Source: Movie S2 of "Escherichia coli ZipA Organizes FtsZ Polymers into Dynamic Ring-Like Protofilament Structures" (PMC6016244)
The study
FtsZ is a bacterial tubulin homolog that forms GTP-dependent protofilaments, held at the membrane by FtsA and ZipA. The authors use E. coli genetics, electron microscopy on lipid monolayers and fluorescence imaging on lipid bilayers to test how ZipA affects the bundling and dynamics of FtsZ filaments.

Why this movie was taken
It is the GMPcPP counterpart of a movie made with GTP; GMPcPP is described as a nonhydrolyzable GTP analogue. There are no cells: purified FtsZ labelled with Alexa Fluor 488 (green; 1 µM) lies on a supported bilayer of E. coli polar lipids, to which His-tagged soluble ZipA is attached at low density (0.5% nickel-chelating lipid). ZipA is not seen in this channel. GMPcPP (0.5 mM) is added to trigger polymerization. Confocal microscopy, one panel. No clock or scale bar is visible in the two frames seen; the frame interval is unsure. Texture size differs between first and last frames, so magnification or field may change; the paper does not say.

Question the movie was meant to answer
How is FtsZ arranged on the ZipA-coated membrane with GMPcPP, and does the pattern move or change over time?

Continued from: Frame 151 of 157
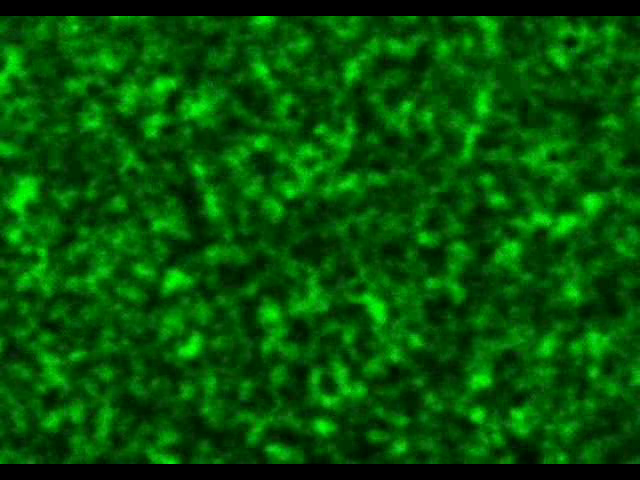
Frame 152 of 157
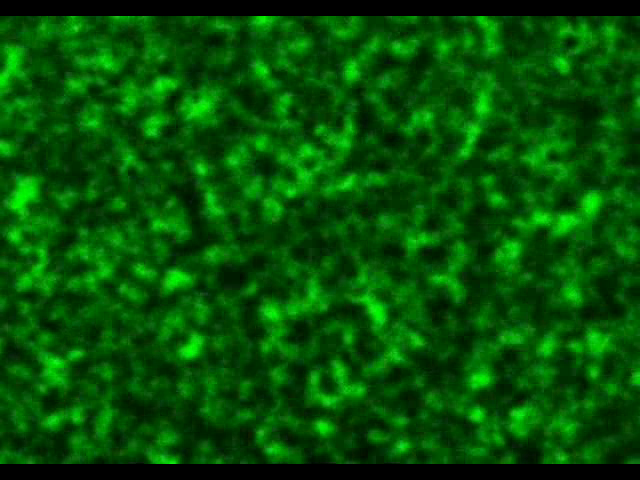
FtsZ again keeps its main assemblies and tightens some of them. The upright arc and its side branch join into one bright forked assembly, the two brightest clusters below the right-hand ring nearly touch, and the compact cluster at the lower edge of the incomplete ring spreads into a short sideways streak. Short filaments have probably bound or come together on shared ZipA at these places, without needing hydrolysis.

The kinked strand survives into a fourth acquired image, still with a dim join, which supports a lasting group of two or more short filaments. GMPcPP would favour that by slowing subunit loss. Its lower segment keeps almost the same tilt, and a faint tail reappears beyond its end, so the earlier small swing need not have been a steady turn. The spot on the lower rim of the upper right ring separates a little from it.

The large lower ring and the slanted streak stay anchored. The change arrives in one step at frame 152, with no directional travel.

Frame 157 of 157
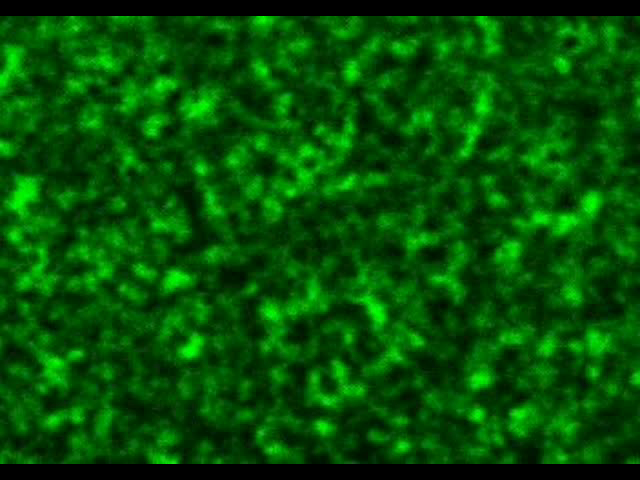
FtsZ shows no visible rearrangement over this last interval. The kinked strand, the clusters below the right-hand ring, the sideways streak to their left and the large lower ring keep their shapes and places, with only slight changes in sharpness. This is most likely one acquired image held to the end, so it says nothing about how still the filaments are.

Across the movie, FtsZ with GMPcPP has gone from a fine field of puncta to a coarser mesh of brighter clusters and short strands separated by darker gaps. New pieces mostly appeared in one step and then stayed, streaks such as the slanted and upright ones persisted for many images, and few assemblies vanished as abruptly as others arrived. No waves, directional travel or network of long bundles appeared. That fits filaments that keep binding or gathering on ZipA and lose subunits slowly. The coarse sampling could hide faster motion. The rings look more like vesicles or bare spots in the bilayer outlined by FtsZ than like FtsZ filaments, but this stays unproven.

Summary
FtsZ subunits join head to tail when nucleotide-bound. In cells, GTP hydrolysis keeps these filaments turning over. Here GMPcPP should permit assembly while suppressing turnover, and sparse ZipA holds FtsZ on the bilayer by its C-terminal tail.

At frame 1, FtsZ forms small puncta, faint streaks and several rings over a haze. From about frame 56 the membrane between the rings fills with label while the ring rims stay about as bright, so the rings stand out less. FtsZ then consolidates to the end of the movie: membrane at least half again as bright as its surroundings rises from about 3% to 9% of the field, and FtsZ-poor gaps grow from about 1% to 14%. Compact clusters arrive in single steps (frames 86, 92, 128, 134 and 140) and stay. The slanted streak strengthens from frame 80 to 128 and then holds, the upright streak is present throughout, and a kinked strand persists from frame 134 to the end.

Much of the rise in overall brightness at frames 98–109, and the fall at frames 110–121, runs smoothly along the scan lines, so it is probably illumination, detection or focus rather than binding and release. Each acquired image is held for six video frames, giving 27 real images; frame numbers give order only.

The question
With GMPcPP, FtsZ lies on the ZipA-coated membrane as a dense mesh of short, often curved assemblies and clusters, without long bundles, waves or directional travel. The pattern changes by slow consolidation in place: successive images are alike, neighbouring regions show no common shift, and the field does not drift or change magnification. Abrupt, lasting gains of label at single sites outnumber abrupt, lasting losses by roughly two hundred to one, which is what slow subunit loss would give. Gradual losses are not counted in that comparison, and some early puncta do fade. Filament curvature of 100–200 nm, reported for FtsZ with ZipA and GMPcPP (PMC5473857), could not be resolved here.

The absence of waves cannot be credited to GMPcPP alone. In earlier work on supported bilayers, FtsZ with ZipA did not make the streams and swirls seen with FtsA (reviewed in PMC5979038), whereas in a membrane-targeted FtsZ a hydrolysis-deficient mutant formed rings that did not rotate (PMC7320174). Sparse sampling could miss fast motion, and treadmilling inside evenly labelled assemblies would be invisible.

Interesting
1. The rings are probably membrane features outlined by FtsZ. They are present at frame 1, as are similar rings in the first frame of the paired GTP movie. In both, the surroundings fill with FtsZ while many centres become dark holes; here even the ring below centre keeps a dark centre as its rim merges with the mesh. Confidence in the observation is high, in the cause moderate. Labelling the lipid and ZipA, with z-sections, would test this.

2. The dark gap beside the slanted streak deepens from frame 80 to the end as the streak strengthens. Neighbouring filaments may have gathered FtsZ, or ZipA with it, from that membrane. Confidence in the observation is high, in the cause low. Two-colour ZipA imaging and photobleaching of both proteins would test this.

3. FtsZ clusters appear in one step on bare membrane and then persist, as toward the lower right at frame 86 and below the right-hand ring at frame 140. Preformed filaments or clusters may land from solution and be trapped by several ZipA contacts. Confidence is high that they arrive and stay, low on how. Faster TIRF imaging, and washing out free FtsZ, would separate landing from local growth.

